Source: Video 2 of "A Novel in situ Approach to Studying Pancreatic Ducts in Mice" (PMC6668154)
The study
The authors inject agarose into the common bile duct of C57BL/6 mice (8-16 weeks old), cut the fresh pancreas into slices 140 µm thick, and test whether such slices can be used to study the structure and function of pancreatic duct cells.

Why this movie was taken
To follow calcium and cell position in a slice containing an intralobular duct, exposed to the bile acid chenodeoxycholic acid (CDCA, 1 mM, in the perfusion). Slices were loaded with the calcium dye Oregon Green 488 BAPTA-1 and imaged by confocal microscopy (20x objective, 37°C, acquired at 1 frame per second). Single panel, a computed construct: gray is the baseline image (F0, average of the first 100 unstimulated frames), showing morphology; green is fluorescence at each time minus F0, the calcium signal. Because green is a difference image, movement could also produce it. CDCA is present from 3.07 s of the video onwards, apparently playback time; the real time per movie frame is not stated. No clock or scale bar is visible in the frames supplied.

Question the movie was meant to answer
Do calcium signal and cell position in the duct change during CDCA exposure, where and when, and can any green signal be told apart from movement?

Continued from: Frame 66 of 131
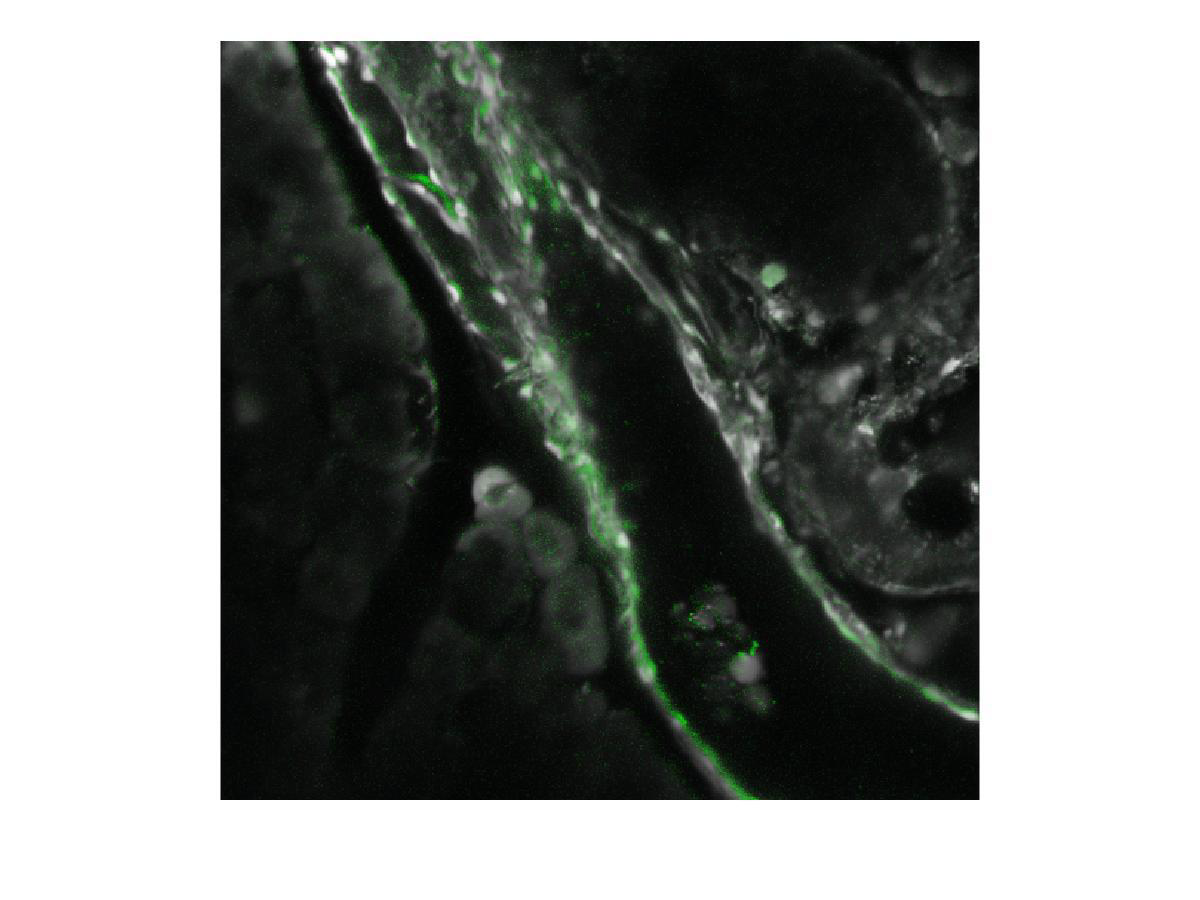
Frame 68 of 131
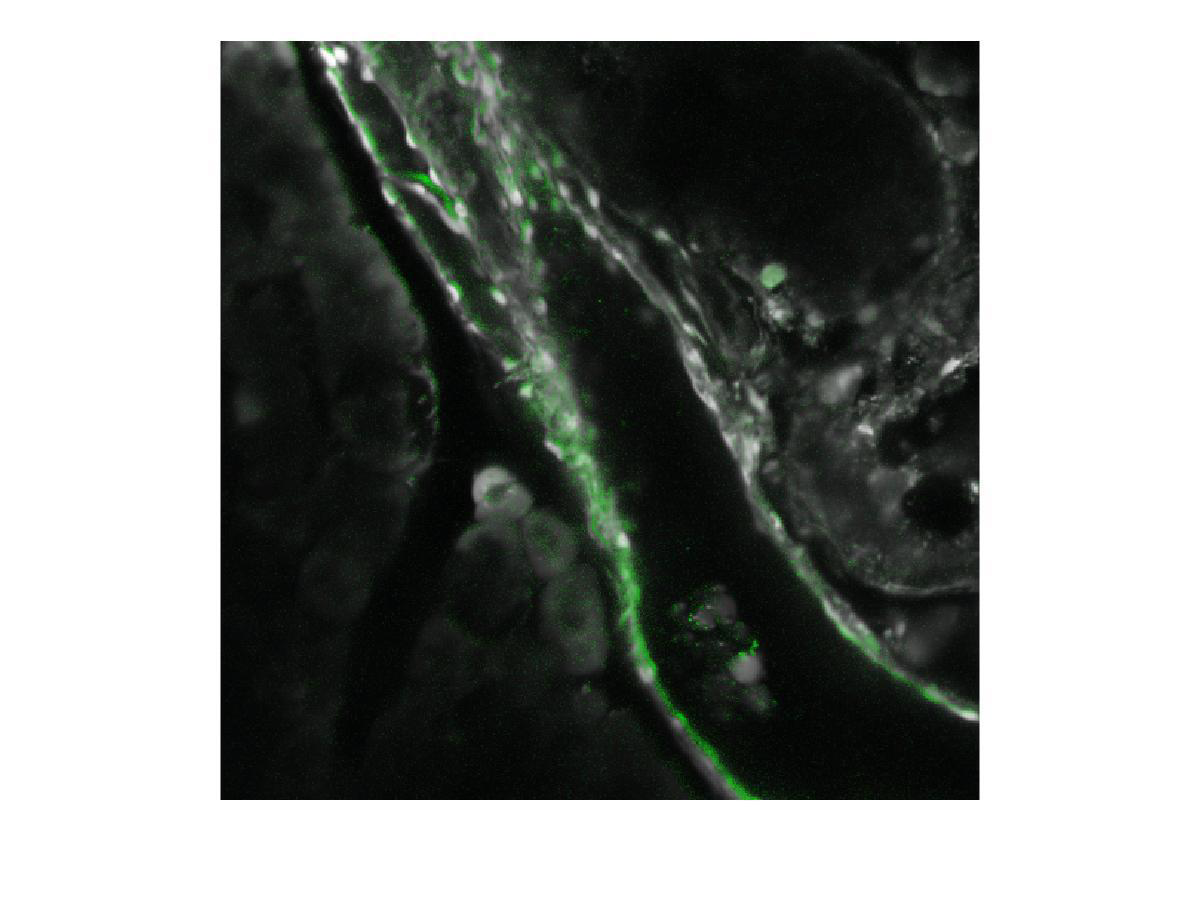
Calcium in the first duct wall is probably climbing again after its pause. Signal strengthens by the current frame, through the thick stretch and down the thinner wall beside the rounded cells. It fills much of the wall, as expected if neighbouring duct cells continue releasing or admitting calcium faster than pumps remove it, perhaps under CDCA. The rounded, probably acinar cells add only a little to their slow rise over these frames, though they are now more than twice their early level.

Movement grows alongside it. In the lowest stretch, the lumen-facing band brightens where the baseline wall was dark, while the original wall stays near baseline; that tissue has probably shifted or swollen inward. The lower opposite wall also carries signal on its lumen-facing side. A single sideways slide of the slice would not readily put signal on both facing surfaces, and nor would a simple change of focus, because deeper planes of this duct carry both walls the same way. Local narrowing of the duct or calcium in its lining cells may contribute. The rest of the opposite wall still lacks a shared rise.

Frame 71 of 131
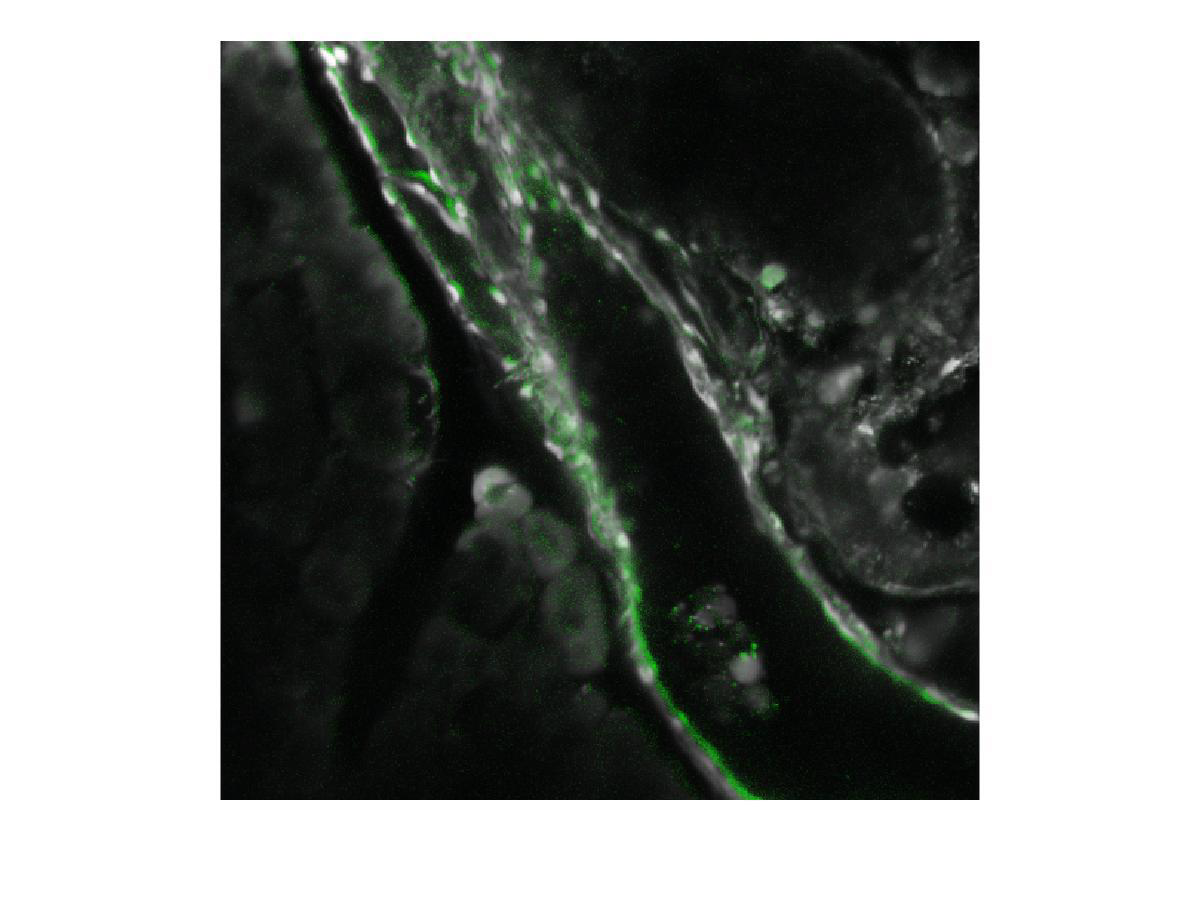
Calcium in the thick part of the first duct wall probably peaks and then eases: its signal climbs further in the next frame, to its highest level so far, then drops by about a quarter and becomes patchier over the last two. Pumps returning calcium to stores or out of the cells could now be outpacing release and entry. The stretch beside the rounded cells falls much less. Some of the converging strands had already dimmed, so a slight focus or position change could contribute.

The edge signals do not fall with it. The lumen-facing band on the lowest wall grows stronger, the slender strand keeps its bright edge, and the loose luminal cells keep their rims and specks. This independence suggests displacement, separable from the more labile signal inside the thick wall.

The lower opposite wall also becomes more confined to its lumen-facing edge, where the signal strengthens, favouring inward movement over calcium filling its cells. Higher in that wall, a small spot brightens, a local event rather than a shared response.

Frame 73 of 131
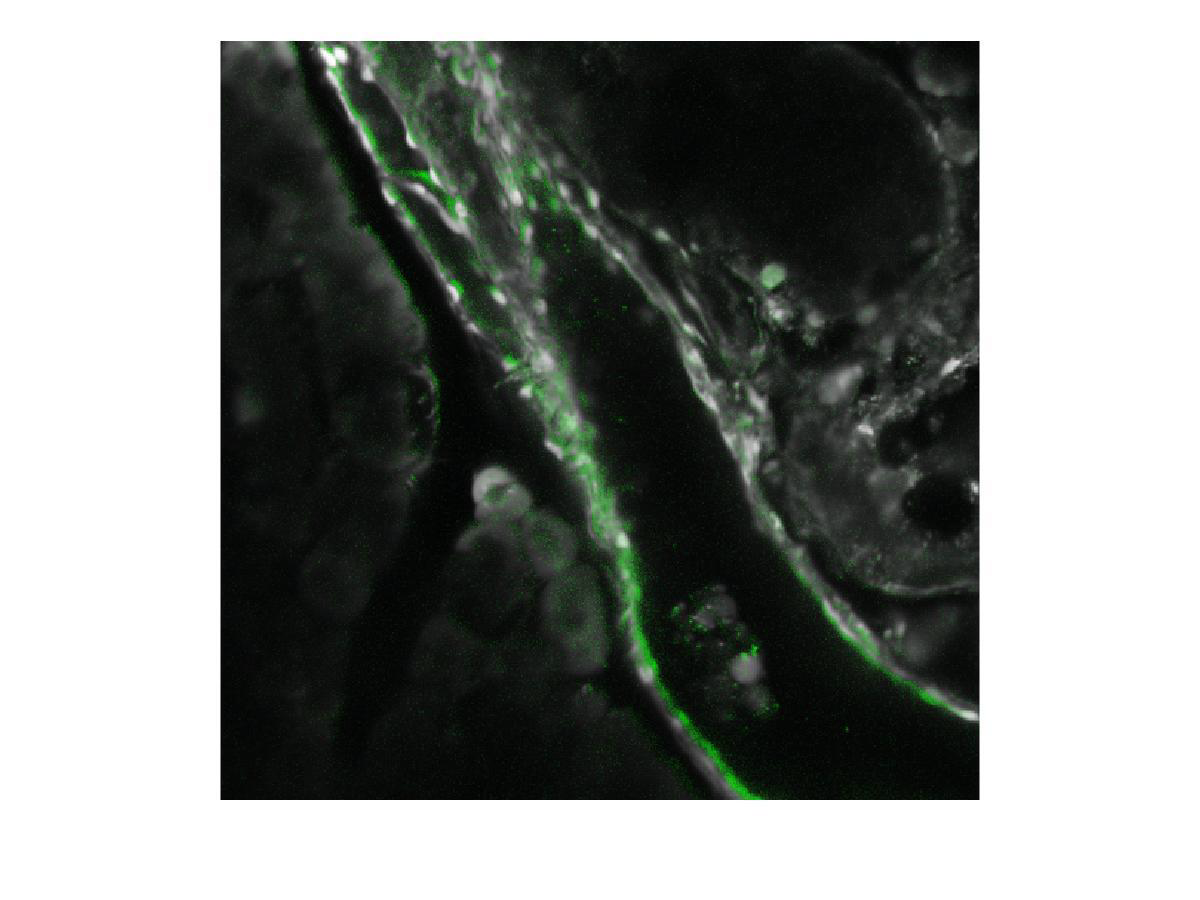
Calcium in the first duct wall probably fluctuates around a raised level, because the easing does not continue. The signal changes little at first, then by the current frame the thick stretch regains more than half of what it had lost, most clearly in its middle and lower parts, and it looks more continuous beside the rounded, probably acinar cells. Those cells only continue their slow, faint climb and the opposite wall does not brighten with it, which argues against a general focus or brightness change. Continued release or entry working against clearance by pumps, perhaps under CDCA, would fit.

Movement remains an alternative for part of it. In the thinner part of this stretch, the signal lies mostly toward the lumen and joins the band along the lowest wall, which is still strengthening, so a further inward shift could raise both. The band on the lower opposite wall strengthens as well and the loose luminal cells keep their rims, consistent with continuing displacement. Higher up, the opposite wall still shows no shared calcium rise.

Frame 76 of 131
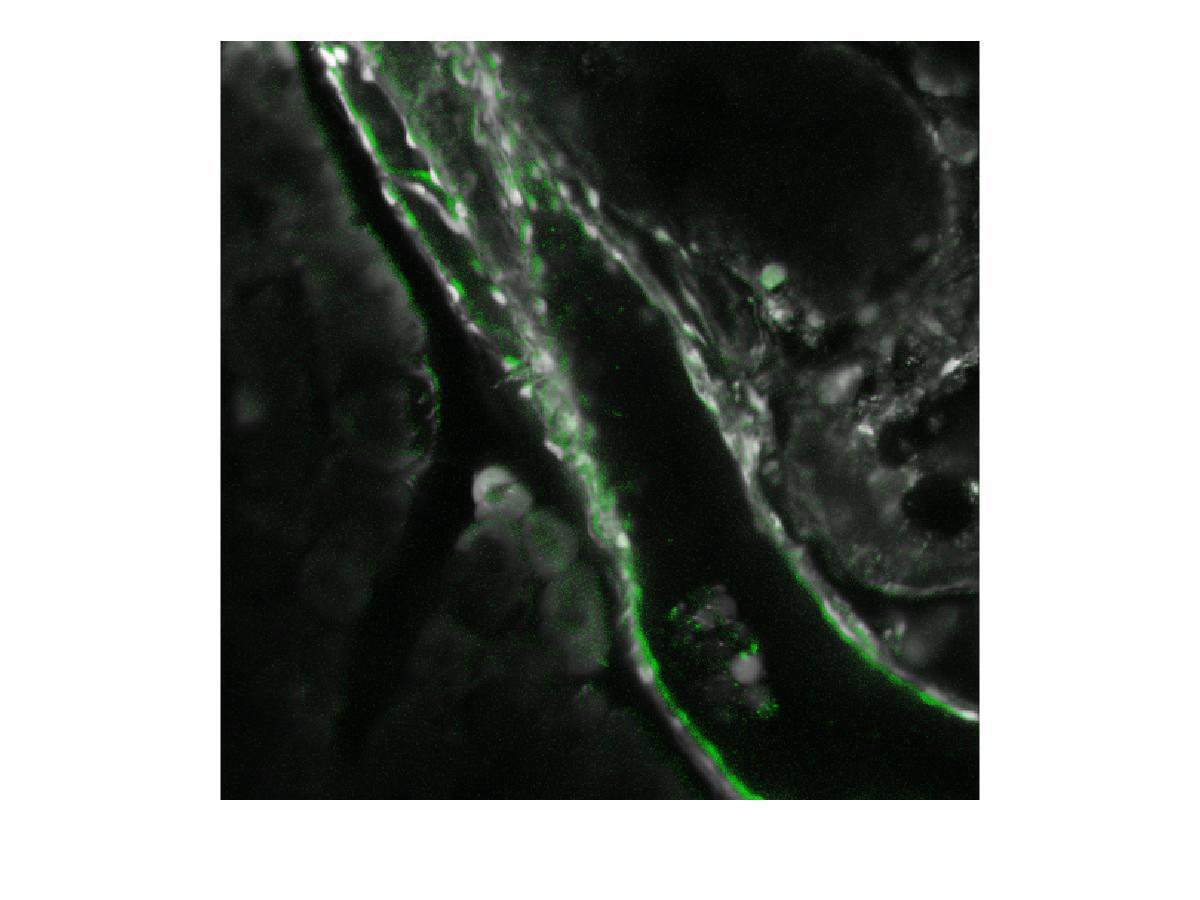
Calcium in the thick part of the first duct wall has probably fallen again, a second dip that supports fluctuation around a raised level. Its signal holds at first, then weakens and breaks into patches over the last two frames, as expected if pumps briefly outpace release and entry. The probable acinar cells beside it do not fall; they are now nearly three times their early level, so a general loss of brightness is unlikely.

The wall below separates position from calcium more clearly. Beside the rounded cells, signal withdraws from the wall's interior and leaves a thin lumen-facing line, continuous with the persistent band farther down. Part of the recovery I described there may therefore have been movement or a transient calcium rise.

The band on the lower opposite wall keeps strengthening and lies farther into the former lumen, a thin lumen-facing edge appears along the upper part of that wall, and the loose luminal cells keep their rims and specks, with slightly more at the cluster's lower end, probably from jostling. This fits inward displacement still in progress beneath a more labile calcium signal. Higher up, the opposite wall still shows no rise filling its cells.

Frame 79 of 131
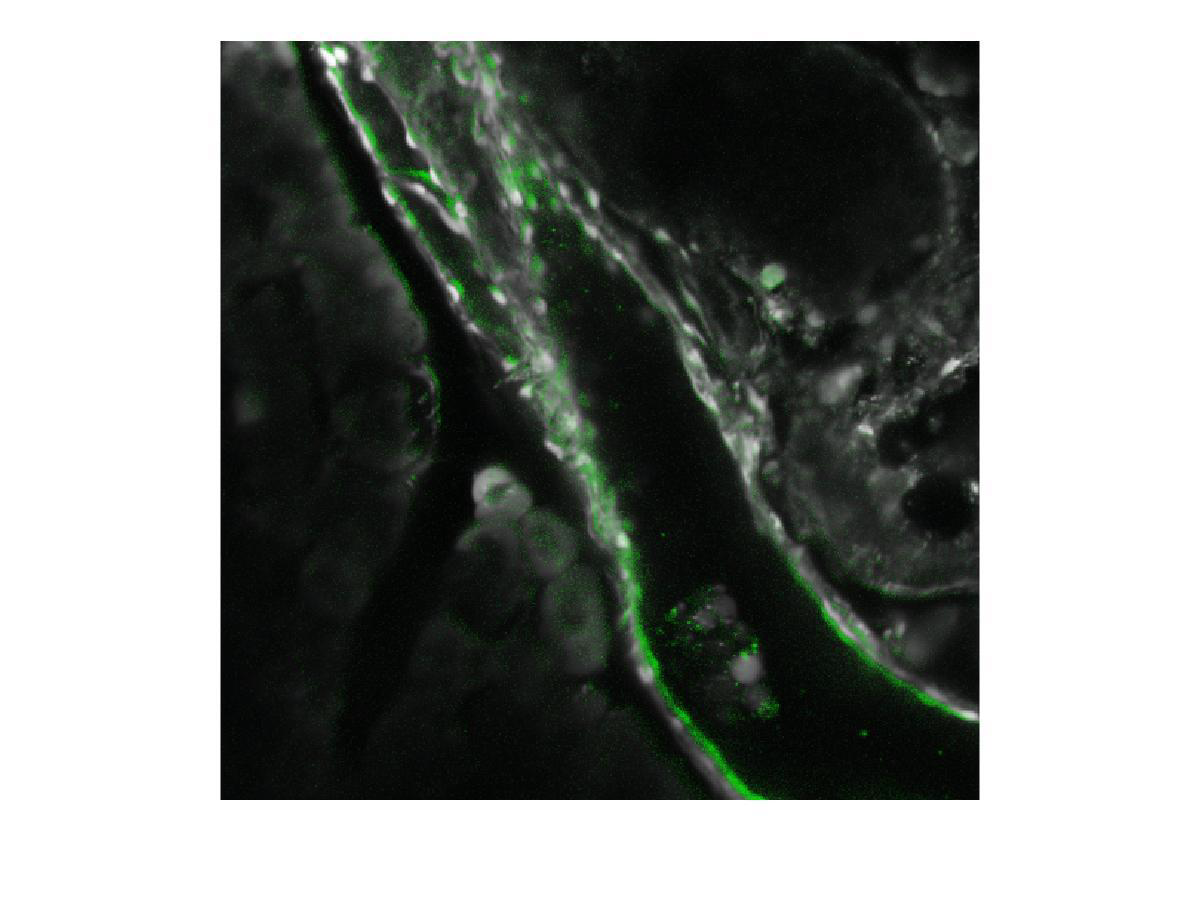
The lower duct is still narrowing slightly, while calcium in the thick first wall probably begins a third, smaller rise. The lumen-facing band on the lower opposite wall becomes a little broader and more continuous, and the facing band on the lowest first wall also strengthens. Each inner surface now lies about 3-5 µm inside its baseline position, in a lumen roughly 105 µm across. Paired bands on the two inner surfaces, with the original wall outlines left near baseline, fit inward displacement or cell swelling better than calcium filling the epithelium. A thinner lumen-facing edge now runs up much of the opposite wall too, so the shift is not confined to the lower duct.

The thick wall stays low for two frames and then brightens in the current one. A few cell-sized spots where the walls converge brighten in the same frame. Their coincidence could mean that calcium rose at both sites or that a small movement touched both; neither rise spreads across the epithelium. The opposite wall still shows no response filling its cells.

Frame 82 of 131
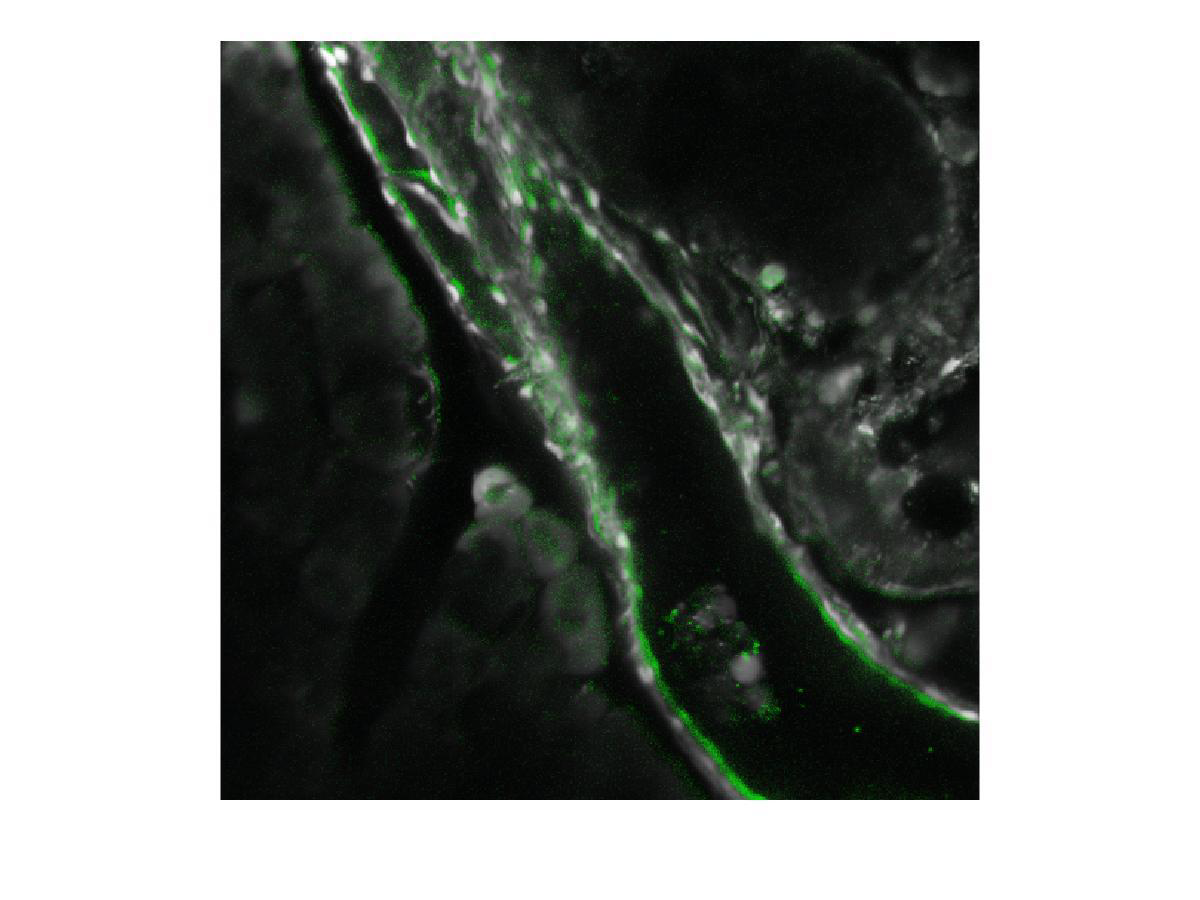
The duct is in a near-steady state over these frames: the walls stay displaced, and calcium in the thick first wall rises slightly for two frames and then eases. Signal there remains patchy and ends below its recent peak, within its earlier fluctuations, as expected if release or entry and pump clearance are nearly balanced. There is still no large, sustained rise across the epithelium of the kind 1 mM CDCA evokes in isolated guinea pig ducts.

The paired lumen-facing bands persist lower down without clear further widening, so the narrowing has probably slowed or paused. Two tiny specks in the lumen drift slowly together, showing that the luminal contents can move independently of any calcium change.

The spots where the walls converge weaken again, ending a brief event. Just below them, the thin lumen-facing edge on the upper opposite wall becomes slightly clearer. Its outline shape favours a small inward shift like that of the lower walls, although calcium in a few lining cells is possible. The faint signal in the rounded, probably acinar cells has stopped climbing and holds near three times its early level.

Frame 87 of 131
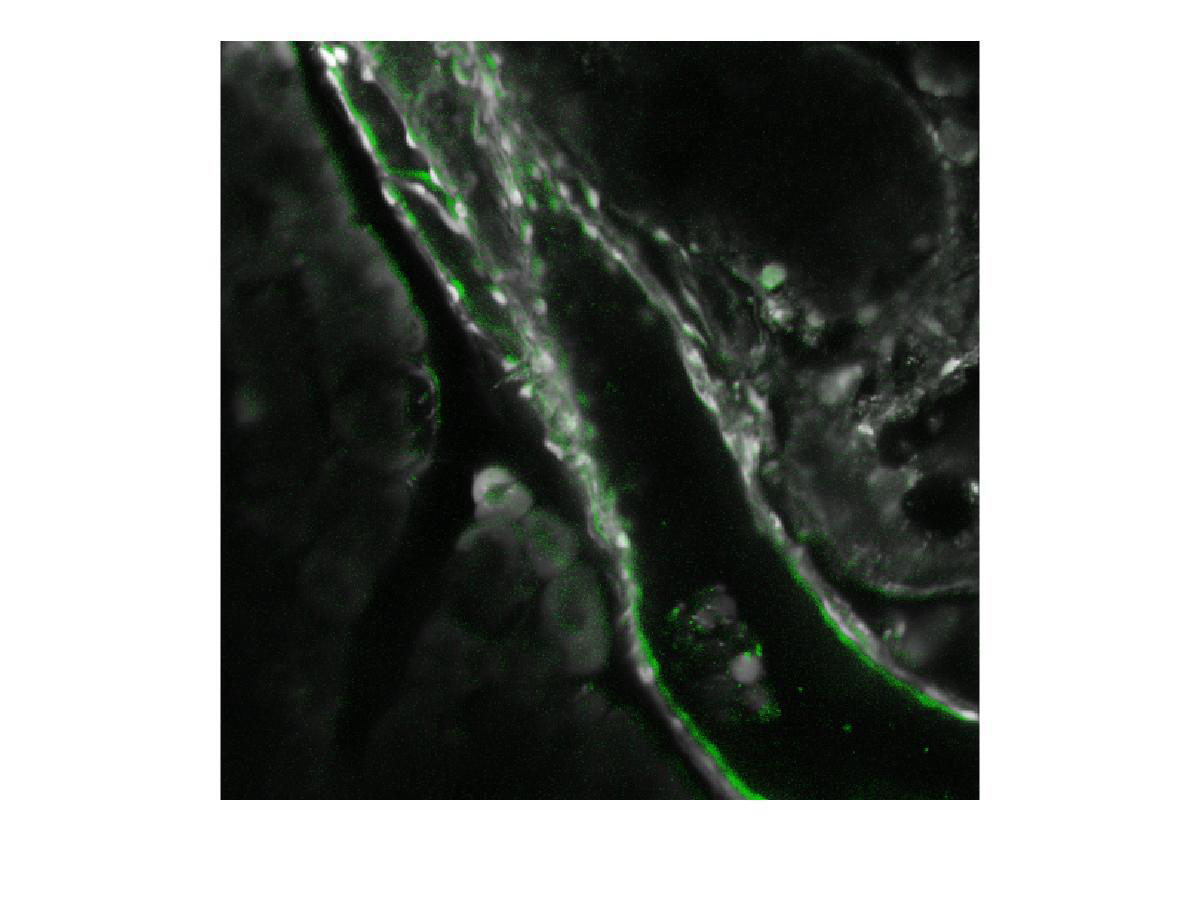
Calcium in the thick first wall is probably easing further toward baseline, while the displaced tissue around it stays put. The signal in this wall thins gradually, to about half of its peak by the current frame, and the converging strands weaken too. Pump clearance slightly exceeding release and entry would fit. The rounded, probably acinar cells lose only a little of their faint signal, so a general loss of dye or focus can explain at most a small part of the wall's decline.

The lumen-facing bands on both lower walls hold nearly steady, as do the slender strand's edge and the rims across the gap. That persistence again favours displacement with no clear further narrowing. The isolated round cell remains above baseline, though lower than at the start, and the luminal specks drift only slightly.

The edge on the upper opposite wall weakens slightly but stays well above its early level, so that stretch also remains displaced. No shared, sustained epithelial calcium rise has developed.

